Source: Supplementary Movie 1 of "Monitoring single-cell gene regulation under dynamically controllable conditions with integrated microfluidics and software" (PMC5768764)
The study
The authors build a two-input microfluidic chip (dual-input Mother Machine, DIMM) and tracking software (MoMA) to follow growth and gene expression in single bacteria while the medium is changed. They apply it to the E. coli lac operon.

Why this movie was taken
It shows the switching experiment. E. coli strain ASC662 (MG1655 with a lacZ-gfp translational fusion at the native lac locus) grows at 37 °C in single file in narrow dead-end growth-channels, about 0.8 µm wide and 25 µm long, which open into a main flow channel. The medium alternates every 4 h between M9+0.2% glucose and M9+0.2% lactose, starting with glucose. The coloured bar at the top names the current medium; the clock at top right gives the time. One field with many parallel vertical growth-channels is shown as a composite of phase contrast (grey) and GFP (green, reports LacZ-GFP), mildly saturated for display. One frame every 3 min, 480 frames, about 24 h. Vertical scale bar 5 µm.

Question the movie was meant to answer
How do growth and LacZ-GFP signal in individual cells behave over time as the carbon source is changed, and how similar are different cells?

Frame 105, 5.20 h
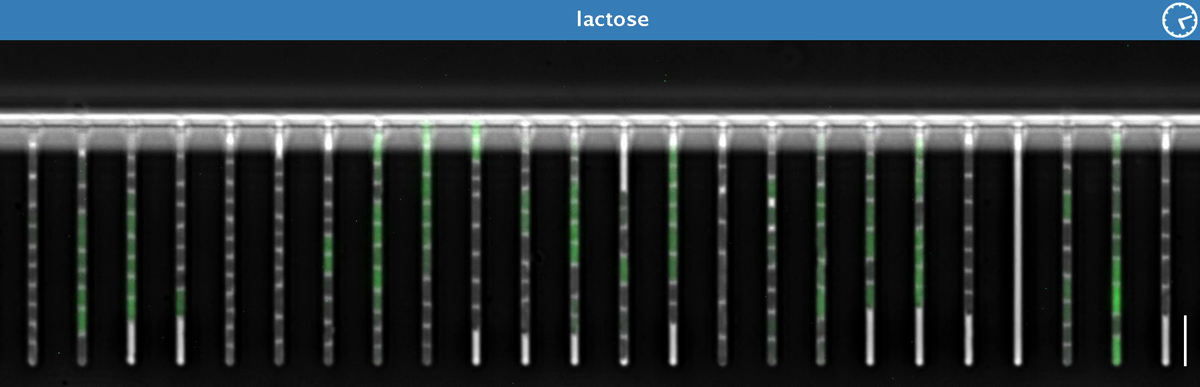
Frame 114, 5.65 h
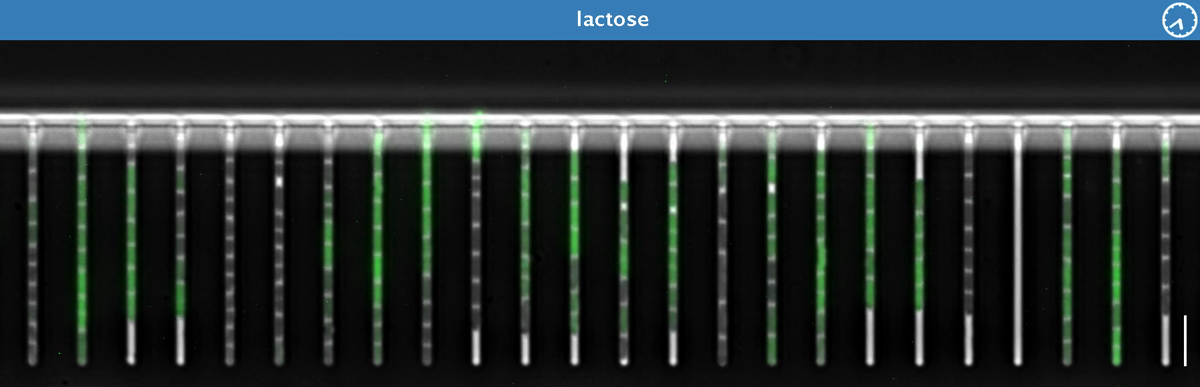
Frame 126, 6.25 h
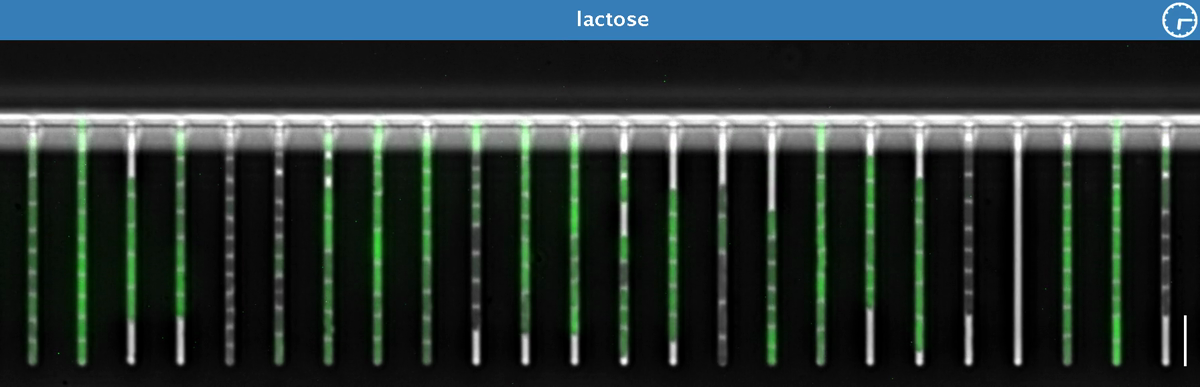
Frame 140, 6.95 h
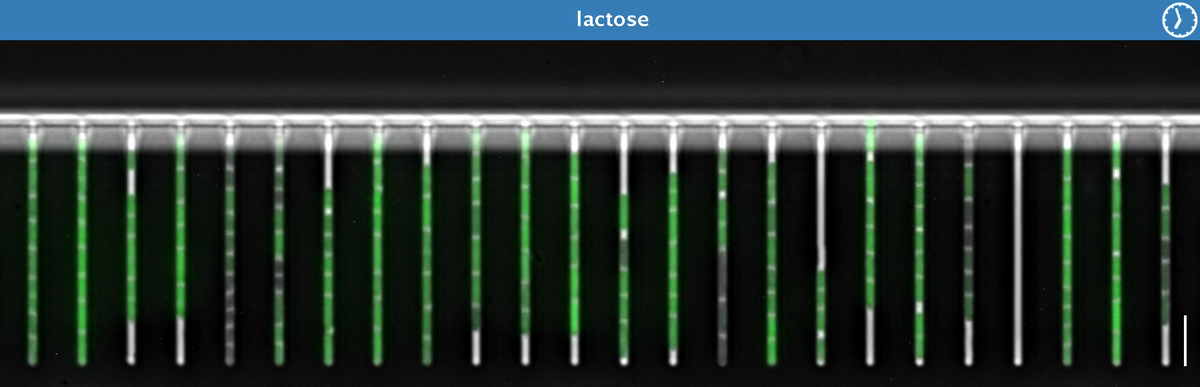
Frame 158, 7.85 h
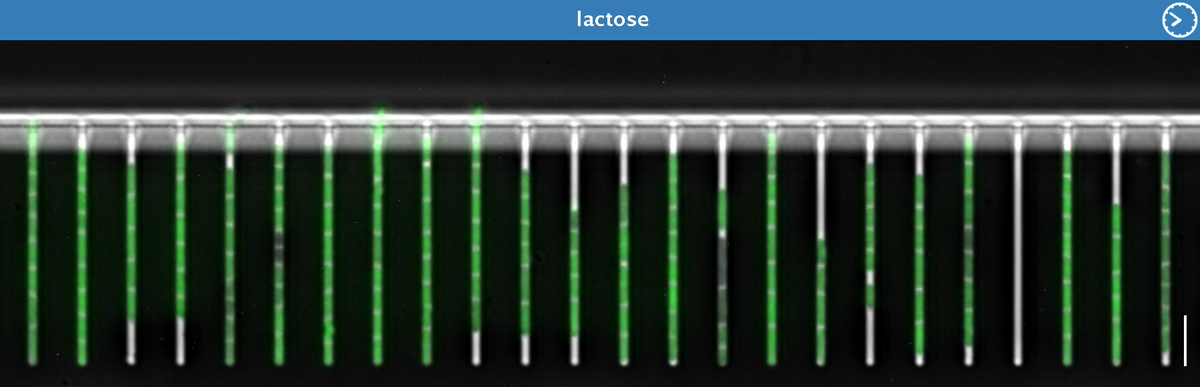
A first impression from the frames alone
Every lineage stops growing, then identical cells restart the lac operon over about two hours, possibly as an early majority and a late group. Growth stalls everywhere within minutes. LacZ-GFP appears in about ten lineages by 4.75 h and in roughly three quarters of occupied channels by 5.20 h. A few lineages stay dark until about 6.3 h, and their slowest cells until over 7 h. Growth resumes largely where the operon turns on. An early bulk with a late tail would suggest two routes: some cells start with leftover LacY/LacZ, and others must wait for a rare leakage event. Lag heterogeneity in this strain has been studied elsewhere. Whether this field really holds two classes, and whether growth or expression restarts first, is not settled by eye.

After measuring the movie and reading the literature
Bacteria pause together but restart lactose use separately
When bacteria are switched from glucose to lactose for the first time they nearly all stop growing at once, then whole channels of related cells restart at very different times over about three hours, which the source paper itself measures and explains.

The mechanism behind this finding cannot be tested in the movie: LacZ-GFP before the switch lies below the display floor, and there is no IPTG or LacI control here. What can be tested holds, and all of it is in the source paper.

Bacteria new to lactose stop growing together when glucose is replaced. Group median growth falls from 0.48 to 0.02 per hour, with a clear drop in 23 of 23 occupied channels. Of 140 tracked cells, 130 fall below a quarter of the earlier rate and 139 below half. The kymographs show cell boundaries going flat at 4.0 h.

They then restart channel by channel. Green appears first at 4.60-5.10 h in 17 channels and at 5.60-6.65 h in six. In 116 cells the lag runs from 33 to 204 min, and 87% of its variance lies between channels. Neighbours that divided longer ago differ more, within channels too, which favours kinship over contact without excluding contact.

Two classes are only partly supported by this field. Channel times favour two groups, weakly on a log scale, while the cell-level log fit favours one. The visible gap is also not the published boundary near 45-50 min, so it probably reflects clustering among few families.

Growth returns with expression. No cell of 140 lengthened by more than 20% while dim. The fitted growth break leads visible green by 12 min, a lead that a clipped display, GFP maturation and the fit can produce.

The paper reports the arrest, the multi-modal lags, the coupling and the same leftover-or-burst mechanism (Fig. 2). Its supplement shows memory, kinship and the loss of long lags with IPTG. It finds no link between measurable initial GFP and lag, which it ascribes to limited sensitivity. The nearest other paper, PMC7738171, settles this with 1633 cells, LacI titration and single-molecule detection. Nothing in the finding is left as new.

One side measurement may be worth checking. At the second and third lactose switches growth dips by about half, in 18 of 20 and 19 of 19 measurable channels, and recovers by about 24 min, where the paper says there is no obvious decrease. A smaller dip also follows one or both returns to glucose (17 of 20 and 13 of 17), so a general effect of changing medium is not excluded. It rests on one movie with no same-medium switch control.

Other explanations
1. Uneven medium arrival: arrest appears in 23 of 23 channels in the first frames and channel order does not predict lag (rho -0.11, p 0.60). 0.02.
2. Position in the channel: deeper cells turn visibly green later (+0.17 min/px, p 0.004, y of 60 or more). For growth restart the slope is +0.22 (p<0.001) over all 110 fitted cells but +0.10 (p 0.16) and +0.11 (p 0.19) once cells near the exit are dropped. Exit loss biases this; a small real depth effect is not excluded. It cannot explain between-channel differences. PMC7738171 S3B stratifies by position (legend read, figure not viewed). 0.03 as main cause.
3. Neighbour help, such as leaked sugar: cannot be separated cleanly from kinship. Against: 14 of 93 adjacent pairs differ by 30 min or more, 4 by 45 or more; one channel-6 lineage stayed near 4-8 units for over an hour beside neighbours at 19-76; neighbours separated longer ago differ more, also within channels (92 pairs, r 0.38, permutation p 0.0005), which fits kinship. 0.1 for a material contribution.
4. One broad waiting time: not excluded by this field at cell level; rejected by the paper (n=316) and PMC7738171 (1633 cells). 0.05.
5. Growth before lac expression: 0 of 140 cells exceed 20% growth while dim. The 12-min lead can come from the clipped floor, GFP maturation (about 6 min) and fitting a break to a gradual rise; these shares were not measured separately.

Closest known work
PMC5768764 (source, opened): same movie, arrest, lags, mechanism. Nothing in the finding is left as new.
PMC7738171 (Julou 2020, opened): nearest other paper; same strain and chip, 1633 cells, 30% short and 70% long lags, growth-induction r2 0.91, LacI and IPTG perturbations, single-molecule threshold. It answers the reader's open questions.
PMC3640066 (Boulineau 2013, opened): growth recovery tracks lac induction (r2 0.85); differs in gradual exhaustion and cells that never arrest.
PMC4177670 (Lambert and Kussell 2014, opened): 4 h glucose/lactose cycles, no lag on re-exposure, response 'eventually became seamless', 15-min bins. Only the brief slowing described under novel_case might be left as new relative to it.

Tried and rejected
Spliced or duplicate frames: none. Fixed 6% elongation threshold gave false early restarts in channel 5, where 6% is one pixel; replaced by a broken-line fit. Cell-level mixture fit as proof of two classes: scale-dependent, kin not independent. Depth effect: clear for green, not significant for growth once exit cells are dropped. My earlier statement that dark cells sat between green ones for over an hour in channels 6 and 13 holds only for channel 6; channel-13 neighbours differed by 36 and 48 min. Dim lineages as growers without lac: the channel-6 lineage grew only 14% by 7.95 h. Bottom-gap misreads in channels 3 and 4 dropped as 1-2 frame tracks. First scripts failed on a missing module and on memory.

